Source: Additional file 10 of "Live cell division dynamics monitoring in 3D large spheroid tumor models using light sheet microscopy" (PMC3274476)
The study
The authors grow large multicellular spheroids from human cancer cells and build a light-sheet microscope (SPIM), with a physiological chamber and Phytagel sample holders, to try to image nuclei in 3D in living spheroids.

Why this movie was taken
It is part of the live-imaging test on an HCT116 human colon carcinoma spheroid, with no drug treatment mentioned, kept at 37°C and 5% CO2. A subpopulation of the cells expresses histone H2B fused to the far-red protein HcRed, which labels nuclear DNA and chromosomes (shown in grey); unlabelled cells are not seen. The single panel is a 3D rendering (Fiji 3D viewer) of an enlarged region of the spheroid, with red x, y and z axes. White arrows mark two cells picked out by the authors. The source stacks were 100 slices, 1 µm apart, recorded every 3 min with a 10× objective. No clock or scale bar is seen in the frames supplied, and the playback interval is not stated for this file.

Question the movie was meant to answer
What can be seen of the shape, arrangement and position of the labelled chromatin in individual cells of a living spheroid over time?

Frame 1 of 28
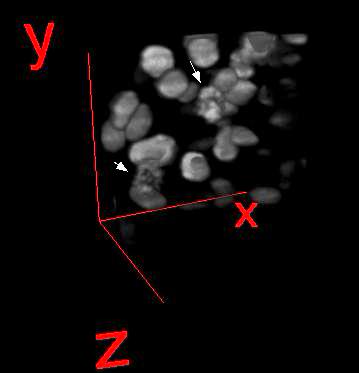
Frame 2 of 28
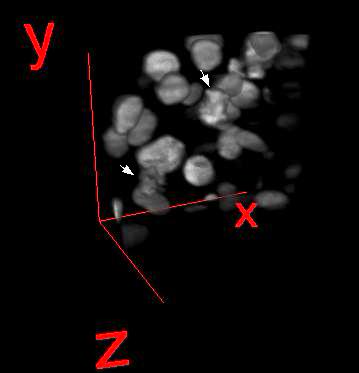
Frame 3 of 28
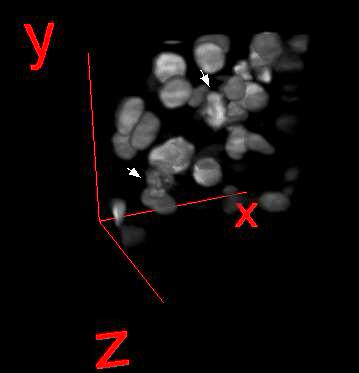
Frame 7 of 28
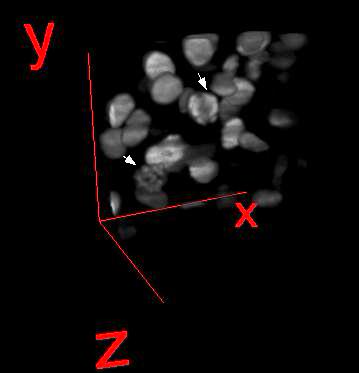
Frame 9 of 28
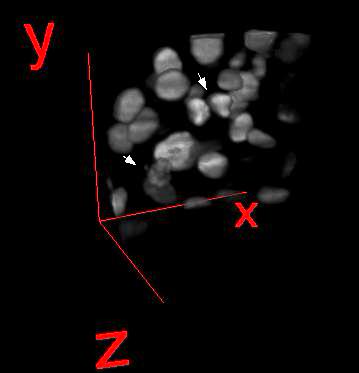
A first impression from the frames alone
The packed nuclei turn slowly around one another instead of only shifting together. Seen: relative to the large spotted nucleus, several neighbours change direction in the same sense. The stacked pair moves from up-right to up-left, the left-flank nuclei swing outward, the bright nucleus below the upper cell rises, and the round neighbour rises slightly. By eye the turn is roughly 20-30 degrees for several nuclei, but smaller for the round neighbour and very small for the elongated nucleus at the far side. The lower mitotic cell does not follow the turn. The earlier notes described a common shift, which does not explain this. Inference: the spheroid may be rotating in its gel holder, perhaps out of plane, or cells may be circulating or shearing past one another. Collective rotation is known in some other three-dimensional epithelial cultures. Any turn would also change the apparent spindle angles, so it matters for reading both divisions.

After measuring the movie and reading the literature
Tumour-ball nuclei shift unevenly, with a modest turn
Over about 84 minutes, all nine tracked neighbours of one large nucleus in a living colon-cancer spheroid change bearing in the same sense, but a shared turn accounts for only about a quarter of their relative motion; the rest is uneven shifting whose cause was not tested.

A first reader noticed that nuclei around one very large, spotted nucleus seem to turn about it. They do: 9 of 9 marked neighbours change bearing counter-clockwise, in this tilted rendering and in Additional file 9, an untilted projection of the same spheroid. The medians are 16 and 17.5 degrees; only three of nine exceed 20 degrees in the main movie. The rendering angle and the alternating sideways jitter are therefore unlikely causes.

The decisive tests could not be run. There are no original stacks, beads, fixed time-lapse or inhibitor, so moving cells cannot be told from a slowly deforming sample.

What could be tested is whether one shared turn explains the motion. A rigid fit gives 8-10 degrees, or 6-9 without the large nucleus; automatic tracks end at 5-6 degrees. It accounts for 24-30% of the squared relative motion, and rough depth reconstruction changes little. Support for a turn over shuffled displacements is modest (P 0.02-0.07). The remainder exceeds hand-marking error in 6 of 10 nuclei if clicks are good to 2 pixels, but in none at 4 pixels in the untilted view; the tilted view gives 9 and 4 of 10.

The large nucleus is a poor reference. In the untilted view it moves 1 pixel while 8 of 9 neighbours move 17-33, and it gives the largest apparent turn of all ten possible origins. In the tilted view it does not stand out as strongly.

The whole spheroid turns 2.6 degrees in 90 minutes. Seventeen of 24 windows turn the same way, which favours some true roll; only two are clearly opposite, but nine differ from the overall turn. A paclitaxel-treated spheroid turns about 12 degrees, and there a shared turn explains half the motion (P=0.002). Rolling is plausible because the spheroid sits loose in a medium-filled cavity.

My reading, at about 60%, is uneven shifting of nuclei plus drift and a modest roll. A dominant roll stays open at about 25%. Active collective rotation is neither shown nor strictly excluded.

The paper does not describe the motion, although Figure 3B shows it and the authors ask for better sample holding and registration. Coherent rotation is documented for organoids. What is left here is a measured, uneven case in one field, useful mainly as a caution when reading division angles.

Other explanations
(1) Roll of the whole spheroid in its holder, about 25% as the main cause. For: it sits in a medium-filled cavity, not embedded; 17 of 24 windows share a sense; the second spheroid turns 11.9 deg. Against: whole-spheroid in-plane turn is 2.6 deg against 8-10 locally (5-6 by automatic tracks), and most relative motion remains after a turn. (2) Out-of-plane turn seen as parallax, about 8%. For: the motorised theta axis is vertical, so any slip there would be out of plane. Against: adding approximate depth hardly improved the fit and a dome-shaped depth term left most scatter (sd x 6.6 to 5.6, y 8.2 to 5.7 px); depth itself is poorly known. (3) Active collective rotation, as in acini or organoids, about 5%: two windows are clearly opposite in sense and frame-to-frame steps are positive only 50-56% of the time, though jitter limits that test; no perturbation available. (4) Stage jitter or rendering, about 2%: jitter is mainly translational and the effect appears in the untilted view. (5) Pure translation: does not fit (displacements above), but permutation support for a turn rather than other relative motion is modest (P 0.02-0.07).

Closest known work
Nearest opened: PMC7903752 (passages on rotation): light-sheet nuclear tracking shows uniform rotation of the monolayer in pancreas and cholangiocarcinoma organoids. Same: light-sheet nuclear tracking in 3D culture. Differs: hollow monolayer and coherent; here a solid spheroid, weak and uneven. PMC4686989 (passages): model of coherent angular motion in confined sheets, citing mammary acini; allows solid-like and fluid-like behaviour. PMC6358060 (passages): HCT116 and EJ layers and collagen-embedded spheroids; measures migration and invasion; the passages returned report no rotation within the spheroid. Abstract only: PMC8564056, spheroid interiors with mixed material states, closest in kind to uneven rearrangement; PMC5993719 and PMC3848935, division and nuclear geometry under confinement. Left as new: only the numbers for this HCT116 field, with no established mechanism.

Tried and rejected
Nucleus K at lower right was mis-matched between views and dropped; its inclusion had altered the origin comparison, re-run without it in a check. The top pair nucleus and the top nucleus were left out because the volume edge clips them. A camera fixed to the drawn axes gave 4.7 px reprojection error, a fitted camera 2.3 px, with similar rotations. Automatic tracks wander off centre and were used for the time course only. Earlier wording that regions turn in opposite senses was too strong: 17 of 24 windows share a sense and only 2 are clearly opposite. The conclusion that the large nucleus is the most extreme origin holds in S9 but not in S10.

